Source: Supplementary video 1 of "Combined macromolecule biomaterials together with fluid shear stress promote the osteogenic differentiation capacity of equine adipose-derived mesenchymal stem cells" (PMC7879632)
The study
The authors culture mesenchymal stem cells from horse subcutaneous fat with scaffold biomaterials, and test how the materials and mechanical stimulation affect cell shape, viability, attachment, migration and bone-type differentiation. The materials are porous, spherical CultiSpher-S microcarriers (MC) and angular silica-collagen xerogel granules under 0.125 mm (B30, or B30 with strontium).

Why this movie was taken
It is one of three live recordings of cell-scaffold complexes. Cells and scaffold were cultured together for 4 days, in static tubes or a rotating bioreactor. Complexes were then placed in a culture dish in growth medium, incubated for 1 h and imaged. The caption does not give the material or the pre-culture; the angular pieces suggest B30, but this is unsure. Single greyscale panel, apparently phase contrast, with no fluorescent marker. The paper states one image every 15 min for up to 72 h; about 290 distinct frames fit this. No clock or scale bar is visible.

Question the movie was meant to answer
How do the cells attached to the scaffold, and the complex as a whole, behave over time in the dish?

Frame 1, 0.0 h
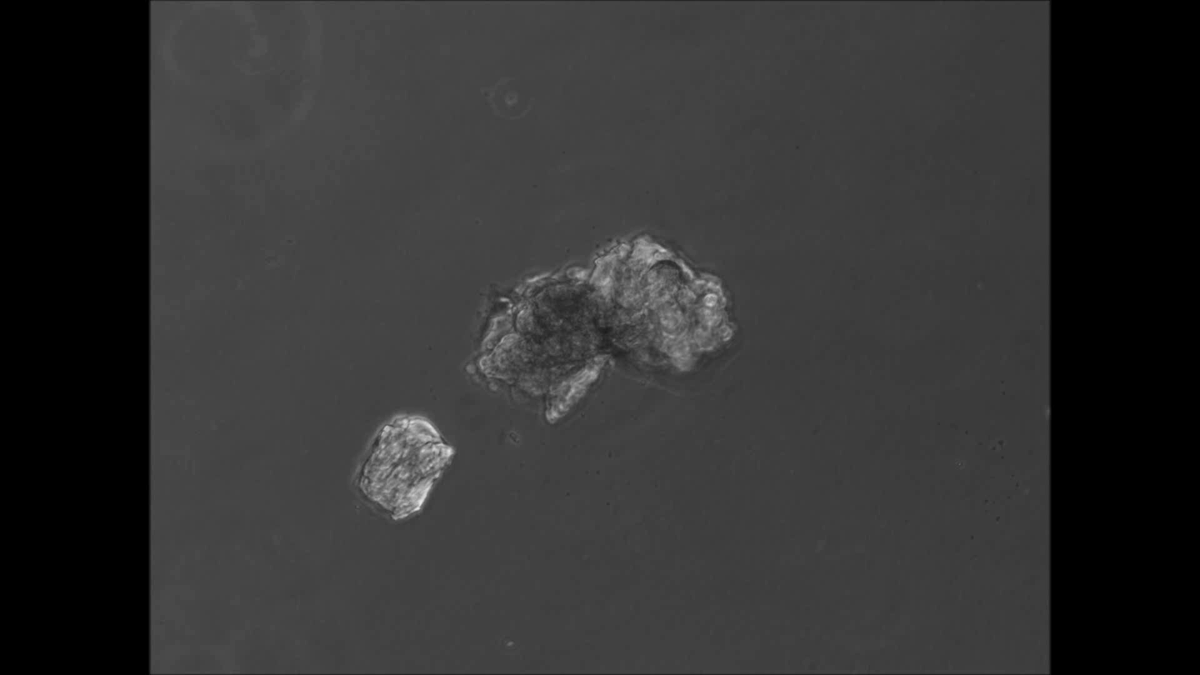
Mesenchymal stem cells from horse fat are anchorage-dependent: they grip a surface through integrins, spread by pushing out actin-rich lamellipodia, and pull on whatever they hold with actomyosin. Here their scaffold is a cluster of angular fragments, probably silica-collagen xerogel (B30), a silica matrix templated by collagen with collagen fibrils at its surface [PMC6954176]; that collagen and adsorbed serum proteins would offer integrin ligands. During the four days of pre-culture, cells can attach to several granules at once, and the cells and the matrix they secrete probably act as the glue between them. The complex has now been moved to a flat dish, which gives the cells a second surface to grip. The movie therefore asks whether they stay on the scaffold, crawl out onto the dish, divide, or pull the granules into a new arrangement.

At the start, about an hour after plating, nearly all visible cells are still confined to the complex. Several granules are held in a compact, two-lobed cluster, and small rounded bulges along its margin are probably cells that have not spread outward, though some could be blebs or dead cells. One faint, dark, thin patch at the smaller lobe's outer end may already be a flattening cell, but it is out of focus; elsewhere the dish carries no spread cell. A separate granule nearby keeps sharp, faceted edges and shows no obvious cells, so it may be bare or only thinly covered.

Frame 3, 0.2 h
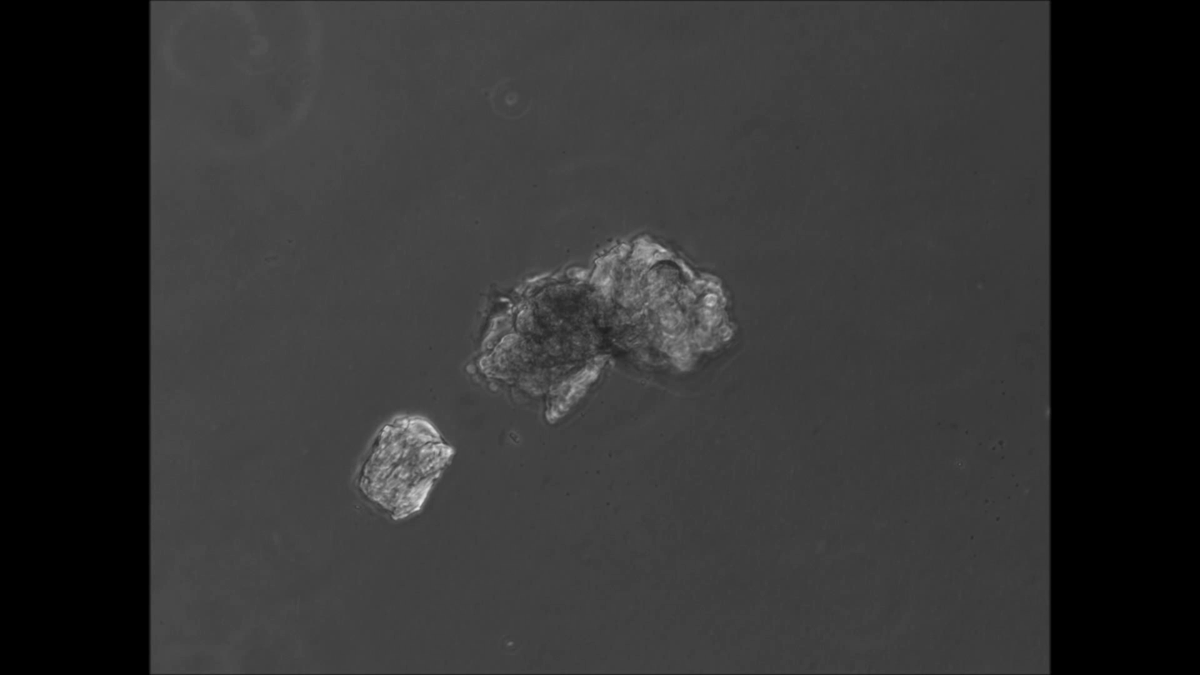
Nothing can be read about what the cells did here, because this frame repeats the first recorded image: images were taken only every 15 min and each is shown several times. The unchanged outline is therefore not evidence that the complex rests stably, that the bulges persist, or that the cells have or have not begun to grip the dish.

The biological question stays where it was. New integrin contacts under the granules would be hidden, and spreading or blebbing can only be judged from the next image onward. Blebs in other cells usually swell and retract within a minute or two, so even consecutive images here would miss a single bleb's cycle and could show only whether a bulge keeps its place.

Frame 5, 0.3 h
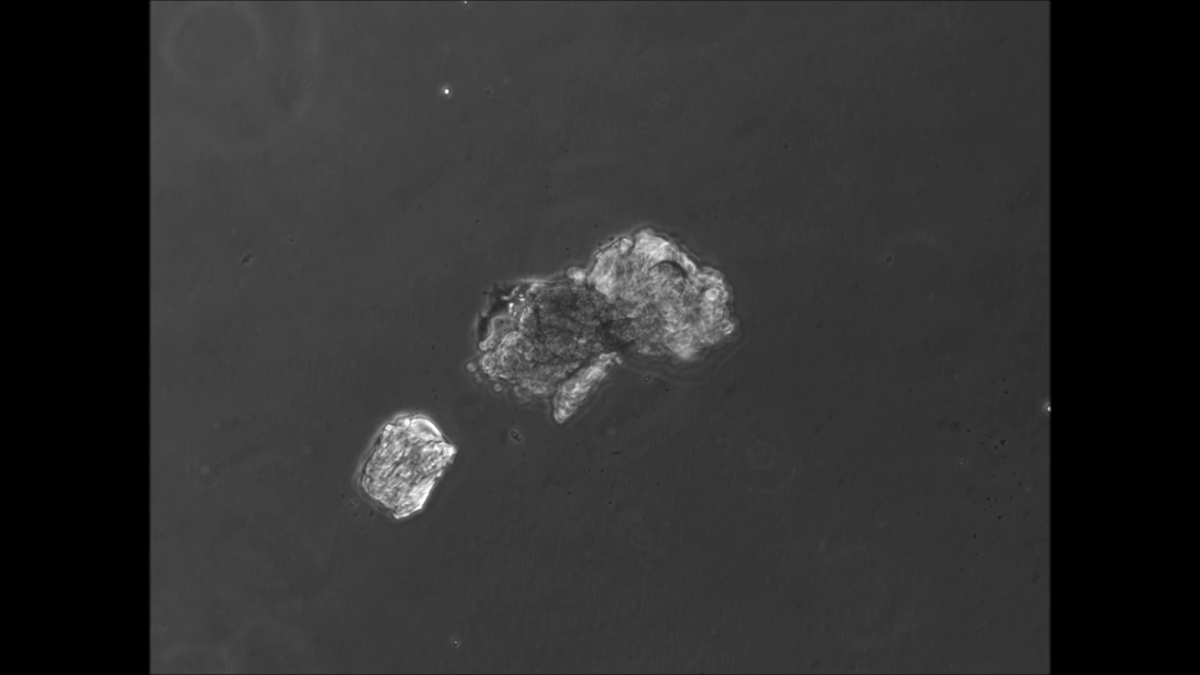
The complex is beginning to shift internally, while almost all of its cells stay on the scaffold. Over the first 15 min interval, the slender fragment under the junction of the two lobes moves slightly toward the larger, brighter lobe, and that lobe edges away from the separate granule. The separate granule holds its place relative to the field, so the whole dish has not simply drifted. Attached cells may be pulling through actomyosin on the granules they bridge, but a loosely held cluster settling under its own weight could move just as far.

At the smaller lobe's outer end, dark, thin, angular patches with pointed tips now stand out. They look like flattened cells with small protrusions and may be the first to touch the dish, although they could still lie on a low ledge of scaffold. Along that lobe's upper edge, a thin, straight border spans toward the notch, as a stretched cell or matrix strand would under tension. The rounded bodies along the lower margin keep their places between images, which fits rounded cells or dead cells better than short-lived blebs. Focus has also improved, so none of these features is certainly new.

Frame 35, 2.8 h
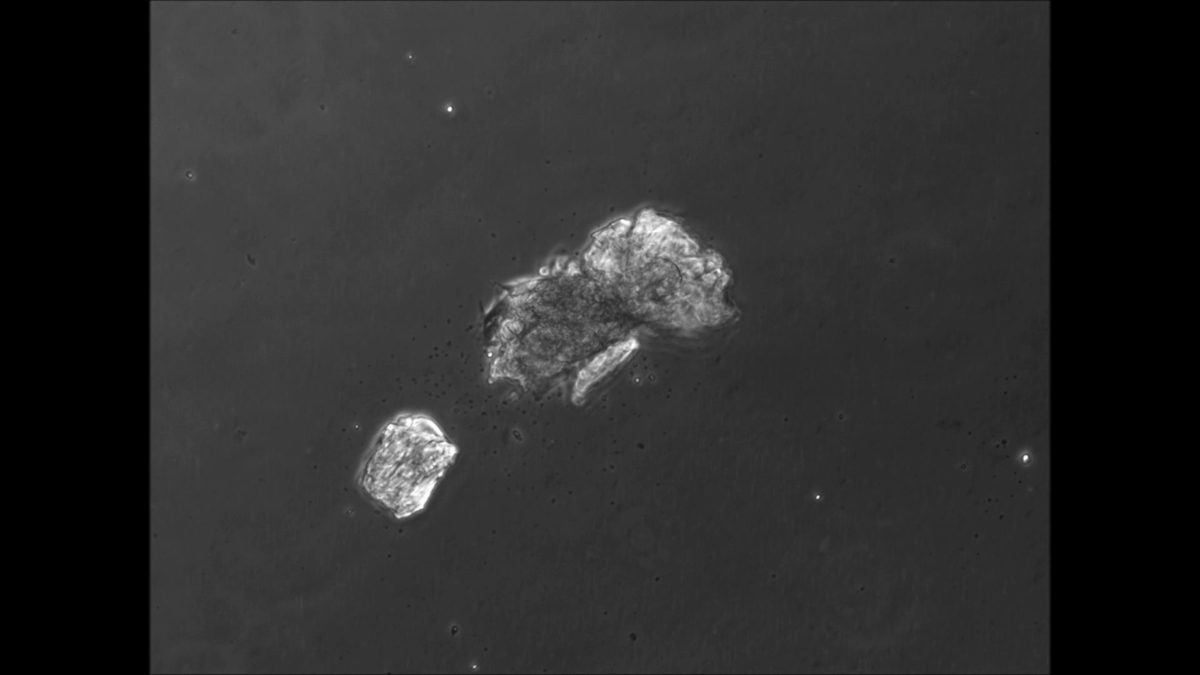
The cells now appear to be moving and reshaping the complex while its outer end keeps an early foothold. Over two and a half hours the whole complex shifts away from the stationary separate granule, its parts by roughly a tenth to a fifth of that granule's width. The slender fragment goes farthest, is carried toward the larger lobe and turns to look narrower, while the smaller lobe's outer end draws inward. The movement is gradual and keeps its direction. That favours sustained actomyosin traction over the passive settling I left open earlier, although slow tipping could contribute.

At the outer end, the dark, flattened patches stay put as the scaffold draws back, and narrow into a few pointed tips joined by taut, inward-curving edges. This is what cells gripping the dish would do as the scaffold pulls away, so the first dish adhesions are probably in place, though still beside the scaffold. Many beads along that margin are gone or less evident; some rounded cells have probably spread, though others may have detached or been hidden. From about 2 h, rounded bodies cluster at the upper notch, either cells rounding or blebbing there, or cells turned into view. Fine particles collect on the dish near this lobe, probably shed or settled debris. No cell has left the scaffold.

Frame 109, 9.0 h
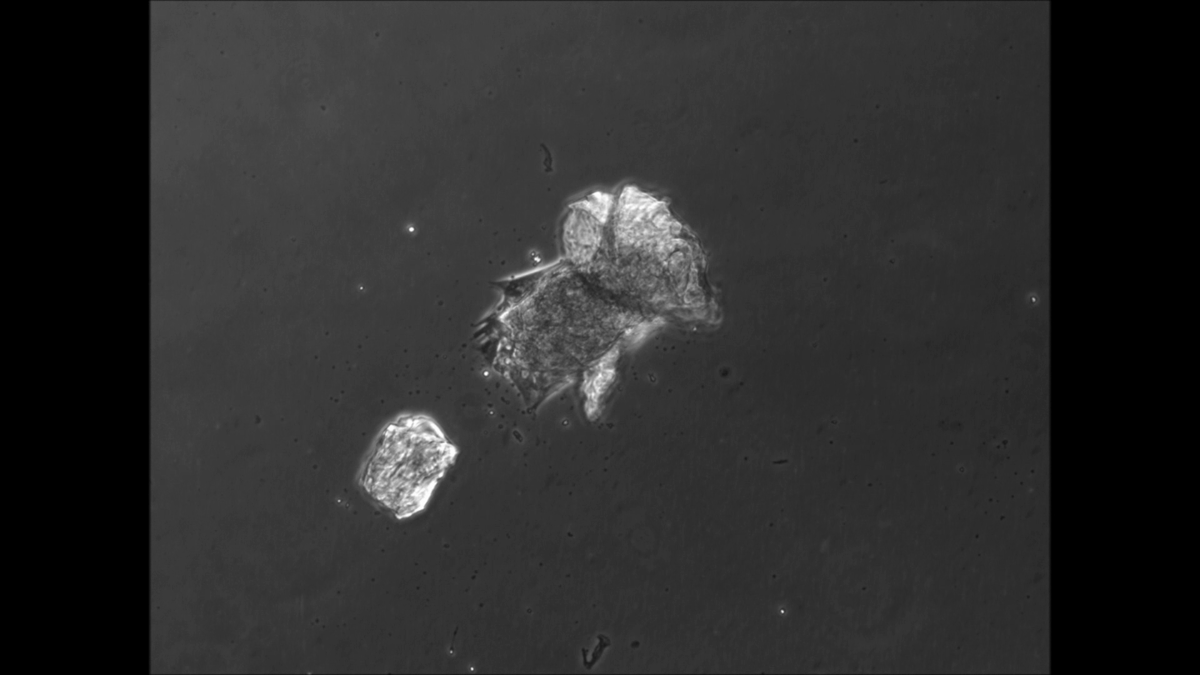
The cells are now extending their anchorage to the dish while still pulling on their granules. At the smaller lobe's outer end, the few early tips multiply from about 5 h into a fan of thin, pointed processes, and by 9 h they form dark, flattened extensions with webbed, inward-curving edges. This is the shape expected when lamellipodia grip at their tips and actomyosin tightens the margin between them. The cell bodies still appear tied to the scaffold, so this is outgrowth rather than free migration.

The rounded bodies at the notch give way by about 6 h to a straight, taut border, probably because some of these cells spread and stretched. One of them separates at about 3.3 to 3.8 h and lies beside the notch without spreading, so it is probably dead or shed material. The larger lobe turns slowly and its cleft becomes clearer, suggesting separate granules pivoting on a shared cell layer. The slender fragment is drawn flush against the smaller lobe by about 5 h, then swings outward between 8 and 9 h. One attachment may have released while another held, as happens when opposing cell forces become unbalanced. The neighbouring granule remains still, arguing against drift.

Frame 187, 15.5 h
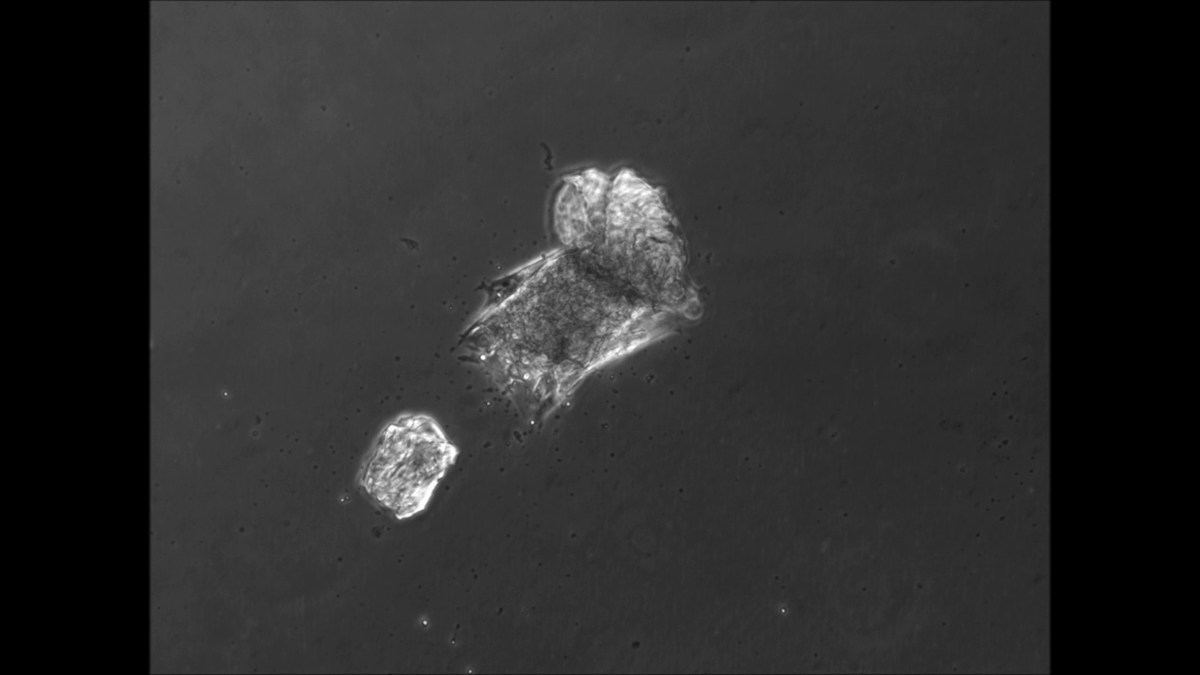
The cells have recaptured the loose fragment and are binding the complex into a tighter body. The slender fragment swings back toward the smaller lobe between 9 and about 11 h, then settles along its flank more slowly. Its outward swing was therefore a temporary shift in the balance of forces, and at least one tether held. By 15.5 h the fragment is hard to distinguish, and a smooth, taut border runs from the larger lobe's corner to the smaller lobe's outer end. Stretched cells, perhaps with secreted matrix, probably bridge the granules there and transmit actomyosin tension between them.

At that outer end, the pointed processes persist and reach slightly farther, keeping their hold on the dish, while straight strands line both flanks. The larger lobe keeps turning slowly and looks narrower, as expected if it is pivoting or tilting under this pull. The separate granule remains still, and no cell has clearly migrated free.

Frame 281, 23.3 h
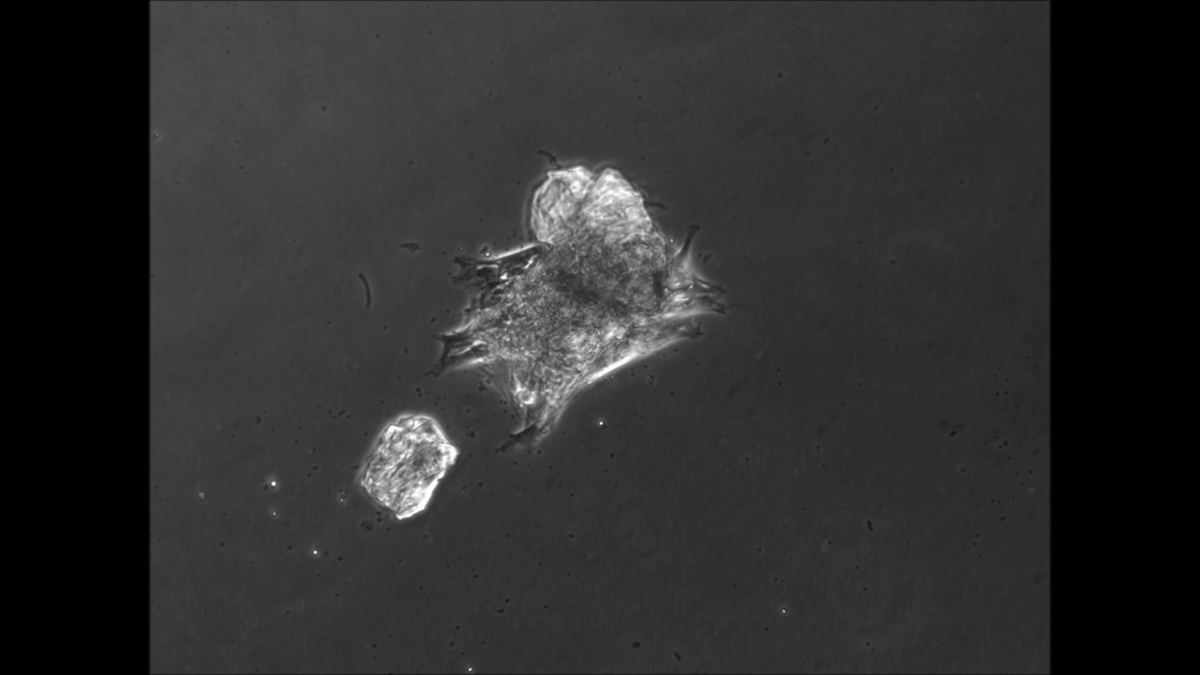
The cells are now gripping the dish on several sides of the complex, turning a one-ended hold into a multi-point anchorage. At the junction corner of the larger lobe, a rounded bulge gives way to a point by about 17 h, then several processes fan out from about 21 h, probably as cells there spread and form new dish adhesions. The earlier extensions at the outer end and along the notch-side flank lengthen and separate into webbed clusters. Their taut, inward-curving edges suggest opposing actomyosin pulls across the granules.

The larger lobe meanwhile moves gradually toward the notch side and the dark border between lobes blurs, consistent with continued pivoting and compaction. A slender piece, probably the same fragment, juts from the lower flank from about 19.5 h, stands out for roughly two hours and is folded back by about 22.5 h, so my earlier "recapture" was not a permanent fixing. The separate granule remains still and without outgrowth, and no cell has clearly left the complex.

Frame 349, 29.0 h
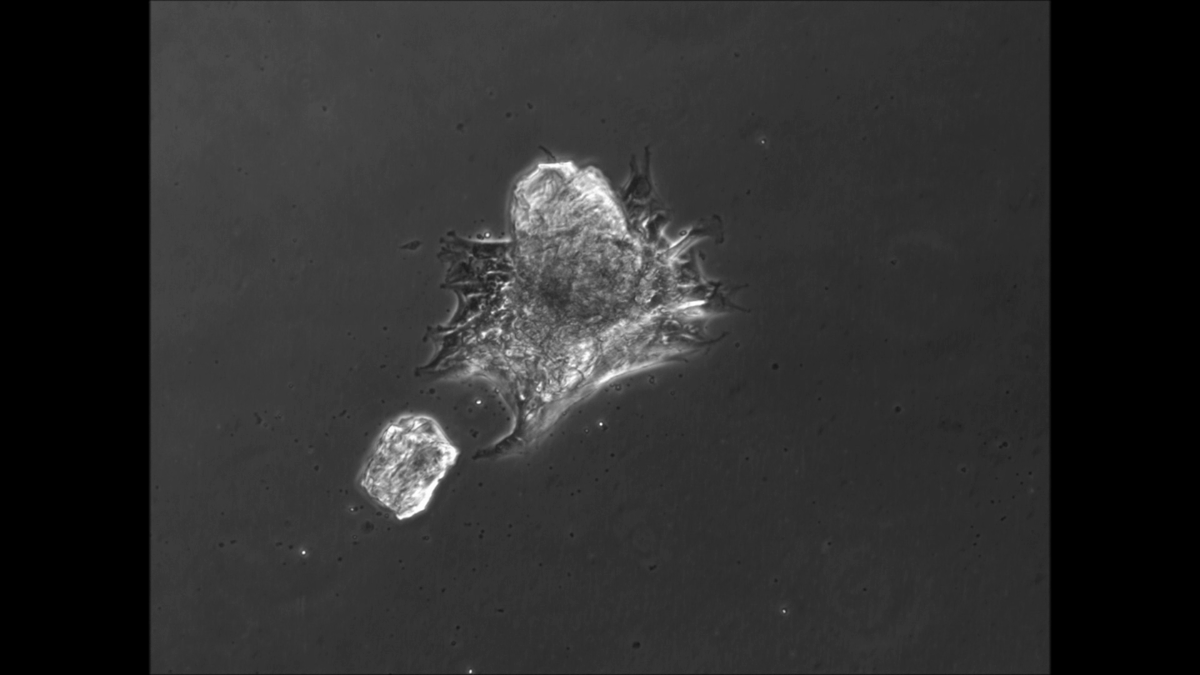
The cells are turning separate footholds into a broader skirt of spread cells around the complex. On the notch-side flank, the two webbed clusters fill in and become nearly continuous by 29 h, probably as lamellipodia advance and more cells descend from the granules. Division could add cells, but none is resolved. A second front appears beside the larger lobe: small tips grow into a dark, pointed extension from about 25 h and branch by 29 h.

The larger lobe keeps shifting toward the notch side, away from this new front, while the separate granule stays still. That fits unequal actomyosin pulls between anchored cells, although the lobe's departure may also uncover cells already beneath it. At the lower outer end, a bright rounded body disappears by about 26 h, and the process there lengthens toward the separate granule, its inner edge bowing into a taut arc. It has not visibly touched that granule, and no cell has clearly broken free.

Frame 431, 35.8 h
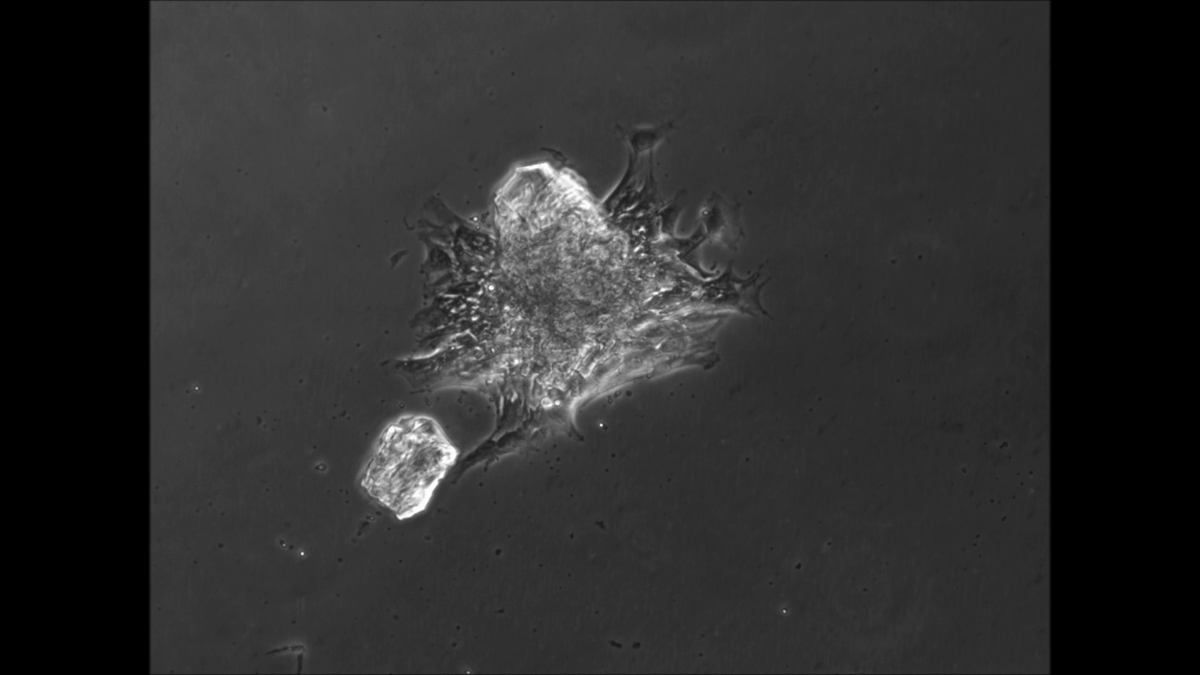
The cells are flattening their skirt onto the dish and have begun to bridge toward the separate granule. The process from the lower outer end straightens and reaches that granule's near corner by about 32 h, then stays there as neighbouring processes thicken its base. Its tip may be gripping the granule through collagen or adsorbed proteins, but it could also be attached only to the dish beside it. The granule does not move, so no effective pull is evident yet.

Along the opposite flank, the bright, taut border gives way to a broader, dimmer sheet that pulls out a new point by 35.8 h. Cells there have probably lowered onto the dish and transferred tension to new adhesions. Beside the larger lobe, the pointed extension lengthens, its end widens into a foot, and its base becomes webbed, while the lobe shifts slowly the other way. A nearby cell spreads outward but still appears tethered. Small paired round bodies at the lower end could be dividing or dying cells; neither is resolved.

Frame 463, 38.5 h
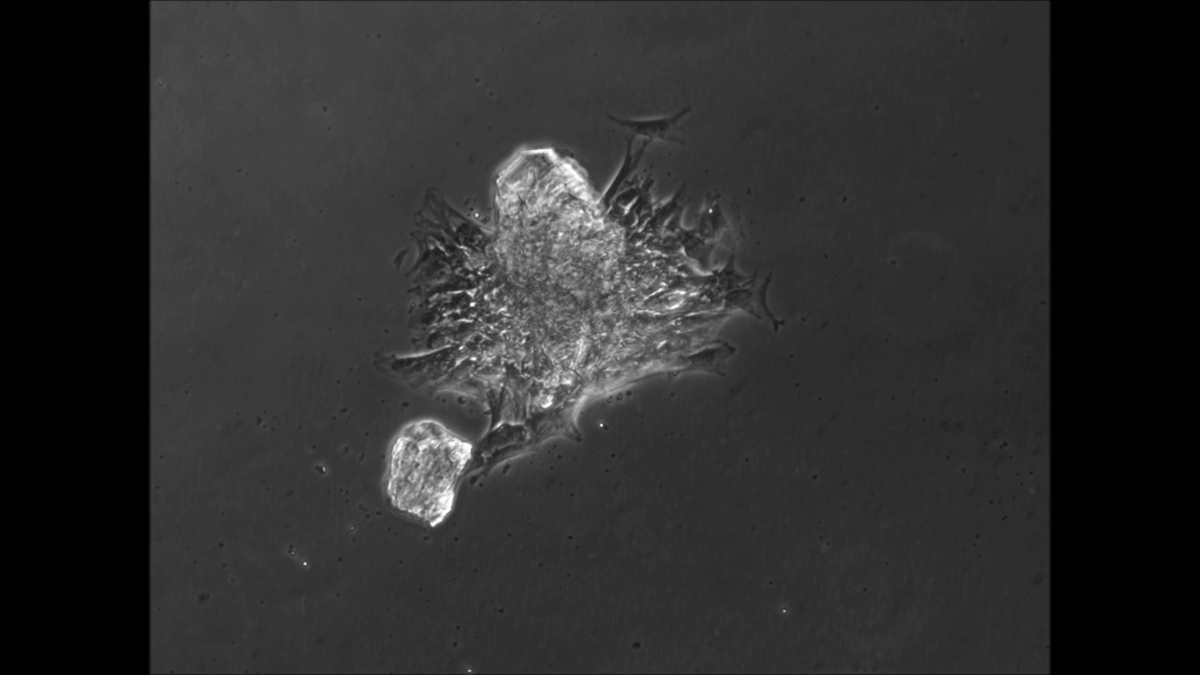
The cells have taken hold of the separate granule and are pulling it toward the complex. After staying still for more than 36 h, it starts to turn and shift inward abruptly at about 36.7 h, moves fastest in the first half hour, and keeps going, by 38.5 h covering about one fifth of its own width. Particles fixed to the dish hold their places, and the granule's corner stays joined to the process, which becomes shorter and thicker with a broad dark body at its base. This supports a grip by the tip: it probably holds the granule through integrins. The abrupt start fits the granule's hold on the dish giving way under actomyosin tension, while the sustained motion afterwards points to continuing pull rather than one elastic jump.

Beside the larger lobe, the foot of the long extension spreads into a taut crescent. One of the thin strands behind it is lost by about 38.5 h while the others thin, as if a cell were migrating outward on a stretched tail; it remains tethered. Neighbouring cells fill in the skirt, and the junction-side process advances its webbed tip. The larger lobe gradually shifts or tilts away from the captured granule, so tension across the complex is still being redistributed.

